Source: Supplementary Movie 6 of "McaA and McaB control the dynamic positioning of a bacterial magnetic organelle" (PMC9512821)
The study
Magnetosomes are membrane organelles that hold magnetic crystals and are arranged in chains. The authors delete genes of the magnetotaxis islet (MIS), a genomic region of Magnetospirillum magneticum AMB-1, and test what they do in chain organization and positioning.

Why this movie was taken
It is one of a set comparing live wild-type and mutant cells during cell division. This is a ∆MIS cell (whole islet deleted) expressing Mms6-GFP (green), a label for magnetosomes, specifically those containing crystals. Left panel ("Merged"): GFP with bright field (grey); right panel ("GFP"): GFP alone. Imaged by HILO fluorescence microscopy at 28 °C under about 10% oxygen, with the cell's long axis vertical. The printed clock (hours:minutes) runs from −01:20 to 03:58, about 2 min per frame over 160 frames, although the movie legend says 1 min. What time zero marks is not stated. No scale bar is visible in the frames supplied.

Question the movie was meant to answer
Where are the labelled magnetosomes in a ∆MIS cell through division, and does their position change over time?

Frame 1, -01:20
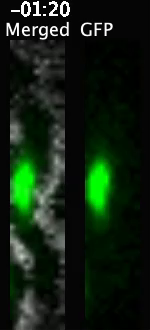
This cell is a helical magnetotactic bacterium that builds magnetosomes, pockets of inner membrane in which magnetite crystals grow. From other work, actin-like MamK filaments and their partner proteins line these organelles up along the cell, so their magnetic moments add and the whole cell turns like a compass needle. At division each daughter needs a share of the chain, so the chain must be split or its pieces moved. In wild-type AMB-1, crystal-bearing magnetosomes are typically spread along much of the cell with gaps between them. This mutant lacks the entire magnetotaxis islet, so the movie tests whether islet genes affect that arrangement and how it is inherited.

At this point the cell holds its labelled magnetosomes in one compact group: Mms6-GFP, marking those with crystals, forms a single patch elongated along the cell axis, near the middle of the visible cell body, with only faint signal beyond it. The patch probably represents a tightly packed chain or cluster, but its brightness is saturated and individual magnetosomes are not resolved, so short gaps could be hidden. Empty magnetosomes would go unseen. The bright-field outline is too coarse to establish whether a septum has begun to form.

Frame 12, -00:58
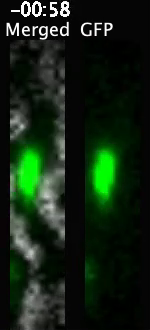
The ∆MIS cell keeps its crystal-bearing magnetosomes together as one group over these 22 minutes. The Mms6-GFP patch stays compact, with about the same length and orientation, and neither divides nor spreads along the cell. The magnetosomes are therefore probably held together, by attachment to MamK filaments, by magnetic attraction between crystals, or by both; this movie cannot separate these.

The group does shift slightly toward the upper end of the cell, mostly in the first 10 minutes, and then holds nearly still along the axis. Parts of the cell outline move the same way and the whole cell drifts sideways, so much of this is probably cell movement. A small slide inside the cell, or uneven growth on either side of the group, remains possible.

The weak signal low at the edge of the field lies outside this cell's dark body, so it probably belongs to a neighbour rather than to a separated share of magnetosomes. No septum can be made out yet.

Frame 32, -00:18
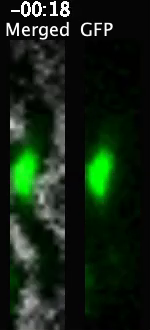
The ∆MIS cell still keeps nearly all its crystal-bearing magnetosomes as one group near mid-body, a full hour into the recording, but something small leaves it. From about -00:32 a very weak Mms6-GFP spot appears just below the main patch, moves down the lower arm over some ten minutes and is lost by about -00:10 to -00:12 or is just fading now. It may be a few magnetosomes that have come loose, or a non-magnetosomal Mms6-GFP focus. The main patch itself neither splits nor travels: its brief dip along the axis returns, as in drift of the cell.

What changes in the main group is its orientation: late in the interval it tilts slightly, its upper end leaning toward the upper arm of the curved cell. The group sits at a bend in this helical body, so the tilt probably reflects magnetosomes following the curved inner membrane as the cell rolls or bends slightly. A rearrangement within the cluster, such as a short chain pivoting or magnetosomes packing side by side, could look the same, because saturation hides individual organelles.

The dark cell body remains continuous on both sides of the group, with no constriction that can be identified with confidence.

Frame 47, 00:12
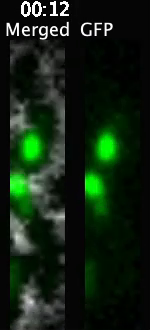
The ∆MIS cell now splits its single magnetosome group into two, one for each half of the cell. The Mms6-GFP patch first lengthens along the axis, shows a waist from 00:00, and by 00:06 is two separate groups of roughly similar size. They keep moving apart to 00:12, mostly because the upper group moves up.

The split is probably division itself: a septum cutting through the mid-cell cluster would leave each daughter's share beside its new pole. The crop and coarse outline hide that site here, but in the paper's longer recording of this same cell a bright band appears across the body between the two halves from about 00:00, so time zero probably marks the division. The groups also become offset sideways, as if the two halves were bending or slipping past each other. In related magnetospirilla, such bending at division is thought to help pull magnetically attracted chains apart, and the earlier tilt may have been its start.

A dimmer tail extends from the lower group down its arm, perhaps a few magnetosomes trailing along the membrane; the crop cuts off part of that group.

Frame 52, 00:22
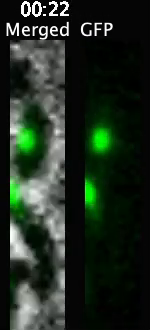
The two halves of the ∆MIS cell keep drawing their magnetosome groups apart, and the upper group is leaving the new pole. Over ten minutes the gap between the Mms6-GFP patches widens steadily, by about a third, even as both patches shift up and then partly back together, as expected of whole-cell drift. The upper group starts nearer the division side of its dark cell body and by 00:22 lies close to the middle of that body, with more cell visible below it. In the paper's longer recording of this same cell, which shows both ends, the poles and the bend of this half stay nearly fixed meanwhile, so growth or rolling cannot account for most of the move.

In M. gryphiswaldense, MamK filament dynamics carry divided chains from the new pole to midcell (PMC5059902), and the same transport could be acting here. In wild-type AMB-1 such repositioning was not observed (PMC5550748).

The upper daughter now tapers toward the lower one, supporting division, although contact at the crop edge cannot be excluded. The upper patch also becomes rounder, perhaps from tighter packing or a change in tilt. The lower group is increasingly cropped, so its apparent shrinkage is not evidence of lost magnetosomes.

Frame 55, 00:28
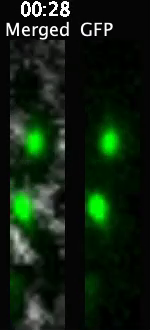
The two magnetosome groups of the ∆MIS cell move a little further apart, by about a fifth, almost all of it in the first four minutes; the spacing then holds. Each Mms6-GFP patch stays compact, so what is being separated is two intact clusters rather than one loosening chain. Both patches also shift sideways together, as expected if the whole pair of cells is drifting.

That drift brings the lower group fully into view. It is at least as large as the upper one, so both halves have inherited a substantial share, although saturation prevents a count. It is elongated and tilted along its cell arm, and appears to lie near the end facing its sister, whereas the upper group sits closer to the middle of its body. The lower share may therefore be starting its move away from the new pole later. Daughter cells pushing apart could equally explain the wider spacing, because the fading bright-field outline does not fix either pole.

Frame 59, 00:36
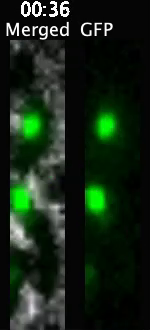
The two magnetosome groups of the ∆MIS cell separate a little further after their brief pause, while each stays intact. The distance between the Mms6-GFP patches grows by about a tenth. Most of that comes by 00:32, when the lower group moves down more than the upper; afterwards the spacing nearly levels off. Both groups then shift up together, and the faint neighbouring signal follows, so this later motion is probably drift of the whole field rather than transport along the cells.

The lower group still lies toward the sister-facing end of its arm and keeps roughly the same place relative to the cell edge beside it. This gives no clear support yet for a delayed move from its new pole; daughters pushing apart or growing could explain the extra spacing just as well. The upper group remains near the middle of its dark body. Neither group sheds a separate patch toward a pole, so whatever holds each cluster together persists after the split. The daughters' boundary remains unresolved.

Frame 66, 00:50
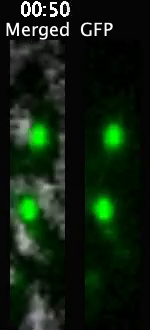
The magnetosome groups of the two ∆MIS daughters have stopped separating. Over 14 minutes the spacing between the Mms6-GFP patches wavers, slightly wider around 00:44–00:46, then returns to its starting value. The extra tenth reported by 00:36 was similar in size to this wavering, so it is weak evidence for continued separation.

Neither group gains clear ground within its cell. The upper one keeps about the same distance from the lower end of its dark body, and the lower one stays near the sister-facing end of its arm; both shift sideways together, as in drift. Transport from the new pole, if it occurred in the upper daughter, has paused, and the lower daughter still shows none.

A brighter band now lies between the upper cell body and the lower group, favouring two separate cells, though the coarse outline leaves contact possible. Both groups remain compact and now look similar in size, suggesting a fairly even split. A faint tail along the lower arm may be a few trailing magnetosomes or dispersed Mms6-GFP.

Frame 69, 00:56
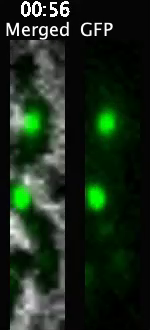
The two ∆MIS daughters hold their magnetosome groups in place over these six minutes, while something small leaves the lower one. Both main Mms6-GFP patches move up and sideways by similar amounts, fastest between 00:52 and 00:54, and the cell bodies shift the same way, so this is mainly drift of the pair. The spacing ends only a few percent wider, within the earlier wavering, so it does not show renewed separation.

The lower daughter's body is now clearer: its dark arm runs well below its magnetosome group, which therefore still sits toward the sister-facing end, probably near the new pole. The upper group remains near the middle of its body. The sisters thus appear to differ in position although both groups stay compact, perhaps because transport or anchoring differs between them.

A weak, separate spot lies down the lower arm and gets farther from the group, its distance growing by over a third between 00:50 and 00:56. A weak spot took a similar path before division. It is probably a few magnetosomes that have come loose, though a non-magnetosomal Mms6-GFP focus remains possible. The main group keeps its size, so any loss is minor.

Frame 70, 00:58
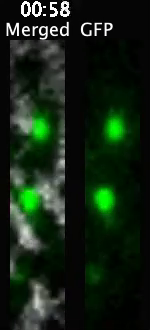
The two ∆MIS daughters keep their magnetosome groups compact and in place over these two minutes. Both Mms6-GFP patches jump sideways by nearly the same amount, and the dark cell bodies and the faint neighbouring signal move the same way, so this is mainly drift of the whole field rather than transport along the cells.

The upper group also moves down slightly more than the lower, narrowing the spacing by about a twentieth. That cancels the small widening seen by 00:56 and stays within the earlier wavering, so the groups are neither separating further nor clearly being drawn back together by magnetic attraction. A slight tilt or shift of one daughter would suffice.

The weak spot farther along the lower arm is no longer distinct, while a dim tail remains just below the lower group. A few magnetosomes leaving focus or dispersing would look like this, so its loss from view does not decide whether organelles were shed.

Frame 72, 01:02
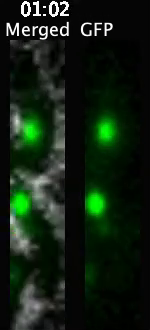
The two ∆MIS daughters still hold their magnetosomes as one compact group each, with no renewed movement along either cell. Both Mms6-GFP patches shift sideways by almost the same amount with the cell bodies, so this is again drift. Their spacing regains only a few percent, within the earlier wavering.

The daughters now look more clearly separate: a brighter band crosses the gap between the rounded lower end of the upper body and the lower group by 01:00 and remains at 01:02. Residual contact at the coarse outline's resolution is still possible. If they are separate, the lower group sits near its new pole, while the upper group remains near the middle of its body.

The upper group lies toward the concave side of its curved cell. In a related magnetospirillum, MamY places the chain along this inner curve, so similar membrane anchoring may persist without the islet. The upper patch's slight dimming could simply be a focus change.

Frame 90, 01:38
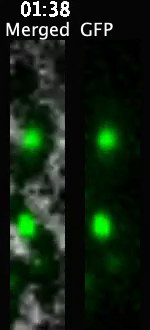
The lower ∆MIS daughter begins moving its magnetosome group away from the new pole, late and abruptly. Until 01:32 the spacing between the two Mms6-GFP patches only wavers. By 01:38 it is about a fifth wider, mostly because the lower group moves down. The visible edge of its arm and the neighbouring signal do not follow by that much, and dark cell body may now lie above the group. In the paper's longer recording of this same cell the daughter's poles and bend move far less than the group, so it does shift inside the cell. Delayed transport toward midcell, perhaps driven by MamK dynamics, fits this. The upper group keeps roughly its mid-body position, and both clusters stay compact.

A weak, discrete spot also leaves the lower group by 01:08, moves down the arm until about 01:16, and then keeps its distance until 01:32; the group's own shift then narrows that distance. It is at least the third weak spot to take this path, so a few magnetosomes may be coming loose repeatedly, though non-magnetosomal Mms6-GFP foci remain possible.

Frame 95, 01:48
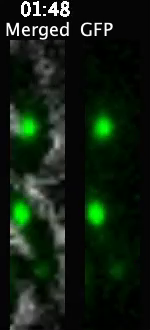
The lower ∆MIS daughter does not sustain the pace of its midcell movement. Its main magnetosome group slips back up while the lower edges of its arm stay nearly fixed, losing about a third of the ground gained by 01:38 but not all of it; it still lies toward the sister-facing end. The spacing between the Mms6-GFP groups shrinks by nearly a tenth up to 01:44, then almost recovers in the last two minutes, mainly because the upper group shifts up. The earlier widening was therefore partly reversible, more like a cluster on a loose or intermittent tether than smooth transport from the new pole.

The weak spot in the lower arm behaves differently. It moves down the arm, mostly after 01:44, while the neighbouring signal does not, and its distance from the main group grows by about half, partly because the group retreats. Something small probably does move independently, perhaps a few magnetosomes riding MamK filaments or drifting once detached, though a non-magnetosomal Mms6-GFP focus remains possible. Both main groups stay compact, so any loss is minor.

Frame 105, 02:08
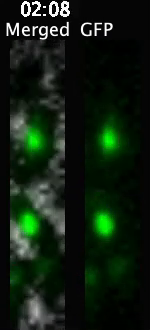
The two ∆MIS daughters still hold one main magnetosome group each, and the upper group makes a short excursion and returns. The spacing between the Mms6-GFP groups widens by about 7% up to 01:58, shrinks by roughly a tenth by 02:04, and ends nearly where it started. Most of this comes from the upper group, which slides toward the outer end of its cell by 01:52, stays there until about 01:58 and then comes back. In the paper's longer recording of this same cell the concave bend and the poles hold still meanwhile, so the group moves inside the cell: its tether allows some play.

The lower group also creeps inward after 01:58, by much less. It may again be moving from its new pole, but the earlier reversal calls for caution.

The upper group becomes narrower, with a faint extension along the axis from 02:02, perhaps a slightly loosened cluster or one turning in view.

The weak spot in the lower arm becomes more diffuse and its distance from the main group falls by about a quarter, so its separation at 01:48 was not sustained and directed transport now looks less likely than wandering. Another weak spot lies close below the lower group from 01:50 to 01:58.

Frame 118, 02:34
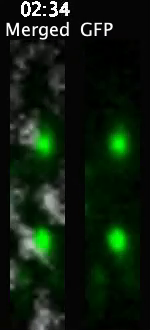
The lower ∆MIS daughter now moves its magnetosome group inward from the new pole, this time steadily. Up to 02:16 both Mms6-GFP patches mostly move down and back up together, as in drift. From 02:20 to 02:34 the spacing widens progressively by about 14%, because the lower group moves down more than twice as far as the upper one. The upper group's motion roughly matches the neighbouring signal, so it is largely drift. The concave edge beside the lower group stays nearly fixed, and the group slides from near its upper end toward its middle, with more dark cell body now visible above.

In the paper's longer recording of this same cell, both ends and the bend of this daughter stay put over these minutes, so growth at the new pole or rolling of the helical cell explains little of the shift. This favours transport toward midcell, perhaps by MamK dynamics, without islet genes. Both main groups stay compact.

The weak spot in the lower arm fades by 02:30. It may have left focus or dispersed; no joining with the approaching group is visible.

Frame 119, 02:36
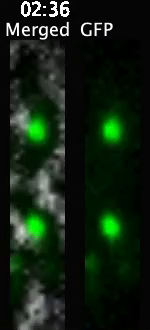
The two ∆MIS daughters keep their magnetosome groups in place over these two minutes, and the wider spacing reached by 02:34 holds. Both Mms6-GFP patches jump up and sideways together by nearly equal amounts, and the cell bodies and neighbouring signal follow, so this is drift of the field rather than transport. The lower group keeps its place beside the concave edge of its arm, with dark cell body still above it. Its inward shift therefore survives this jump, but two minutes is too short to show that it is lasting, given the earlier reversal.

The outlines are clearer now, and both groups appear to lie toward the concave side of their curved cells. This extends to the lower daughter what I noted for the upper one at 01:02, and is compatible with inner-curve anchoring, probably through MamY, persisting without the islet. Very faint signal remains in the lower arm, too diffuse to identify as the earlier spot.

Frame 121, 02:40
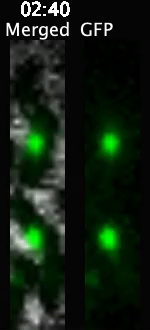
The two ∆MIS daughters keep their magnetosome groups where they were, each as one compact cluster. Both Mms6-GFP patches move down over these four minutes, mostly after 02:38, and the cell bodies and neighbouring signal move with them, so this is drift reversing the earlier upward jump. The spacing changes by only about 2%, so the wider separation reached by 02:34 persists.

The gap between the daughters is clearer: a bright band separates the upper body from the lower cell, whose dark body continues obliquely above its magnetosome group. This strengthens the reading that the lower group no longer sits right at its new pole, although the crop may hide that pole. Both groups stay beside the concave cell edges, as expected if inner-curve anchoring holds them against wandering.

The upper patch looks slightly smaller, probably from focus. A faint tail below the lower group reappears along its arm, with no separate spot leaving it.

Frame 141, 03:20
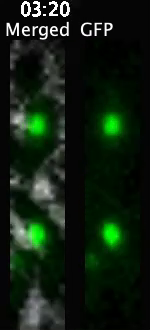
The two ∆MIS daughters draw their magnetosome groups further apart, and the extra distance lasts, unlike the reversible wobble seen earlier. The spacing between the Mms6-GFP groups grows by about 15%, in two steps (by 02:46 and between 03:00 and 03:06), then holds to 03:20.

Each group contributes in turn. In the first step the lower group lags behind the upward drift of the upper group and neighbouring signal, so it continues inward from its new pole and then stops, about a third of the way along its cell. In the second, the lower group moves down about as far as the neighbouring signal while the upper one follows less: the upper group slides away from the division side, beyond mid-body toward the outer, older pole. In the paper's longer recording of this same cell, the poles and concave bends of both daughters shift much less than the groups, so growth or rolling is not the main cause. MamK-driven movement without islet genes could explain it, but a slide past midcell is not what simple centring predicts.

Each group stays compact beside the inner curve, so magnetosomes that move appear to move as a unit. Neither group spreads into the gapped arrangement typical of wild type.

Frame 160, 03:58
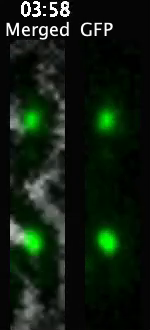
The two ∆MIS daughters end the movie with their magnetosome groups further apart, because the upper group slides a little more toward its outer pole and the lower one inward. The spacing between the Mms6-GFP groups grows by about 9% by 03:26. Set against the neighbouring cells in the paper's longer recording of this same cell, both groups move by similar small amounts over this step. The lower group then wavers back by 03:34 and recovers by the end, while the upper one stays shifted, so the spacing dips around 03:40 and ends about 11% wider.

The upper group now lies roughly a quarter of the way from its outer pole, and the lower one about a third of the way from its new pole. The poles and bends barely move, so growth or rolling explains little; MamK-driven movement or a loosely held cluster could each produce it without islet genes. The upper group stays beside its concave edge; its dimming could be focus or bleaching.

Nearly four hours after the split, each daughter still holds one compact group beside its inner curve. Losing the islet thus leaves division and repositioning of the cluster possible, while the gapped wild-type arrangement never appears.

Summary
The ∆MIS cell kept its crystal-bearing magnetosomes together, divided them as a block, and each daughter then moved its share as a unit. MamK filaments, magnetic attraction or both probably hold such a group together. One Mms6-GFP cluster stayed near mid-cell from -01:20, lengthened, showed a waist at 00:00, and became two similar-sized groups by 00:06. The upper group left the new pole quickly and reached mid-body by about 00:28. The lower one stayed beside its new pole until about 01:26, stepped inward by 01:38, slipped partly back, and moved in steadily between 02:20 and 02:48. From about 03:00 the upper group slid on toward its outer pole. The spacing at 03:58 is about 1.8 times that at 00:28.

The paper's longer ∆MIS recording (Supplementary Movie 9) contains this same cell and shows what the crop hides: a bright band crosses the division site from about 00:00, two bodies are distinct within the hour, and the faint signal at the crop edge belongs to a neighbouring cell. The daughters' poles and bends move much less than the groups, so growth or rolling cannot explain most of the repositioning. Contact at the level of the envelope remains unresolved.

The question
The labelled magnetosomes start as one compact mid-cell cluster, become two beside the division site (00:06–00:12), and remain one main group per daughter to the end. Their position does change. The upper group goes from near the new pole to mid-body (00:28), and ends about a quarter of the way from the outer pole. The lower goes from the new pole to about a third of the way along its cell (03:58). In the companion wild-type movie, two subgroups per half remain and the distance between halves does not grow. Other work found wild-type AMB-1 chains static before and after cytokinesis (PMC5550748), whereas M. gryphiswaldense moves its chains from the new pole to midcell in about an hour (PMC5059902). AMB-1 without McaA or McaB also has a gryphiswaldense-like chain, with altered MamK dynamics (PMC13170167). Loss of such regulators could therefore free the cluster to move here. One cell cannot prove that, and MamK is not imaged.

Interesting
1. The daughters reposition at different times: the upper within half an hour, the lower mainly after 01:26. The lower daughter is also clearly the longer one, so unequal division, old-pole and new-pole inheritance, or stochastic transport might set the timing. Confidence is moderate to high for the difference, low for the cause. Pole markers across many cells, with and without functional MamK, would test it.

2. Both groups stay beside concave edges while sliding along the cell, and the upper one makes an outward excursion at 01:52–01:58 and returns. MamY-dependent inner-curve anchoring may persist without the islet while the grip along the axis is loose. Confidence is moderate for placement, low for mechanism. Three-dimensional imaging of ∆MIS with and without *mamY* would test it.

3. Weak spots repeatedly leave the main group and travel down the lower arm: from -00:32, around 00:50, and from about 01:08, the last wandering there until about 02:30. They could be a few detached magnetosomes or non-magnetosomal Mms6-GFP foci. Confidence is high that they move, low for identity. Correlative electron microscopy, or a second magnetosome-membrane label, could identify them.

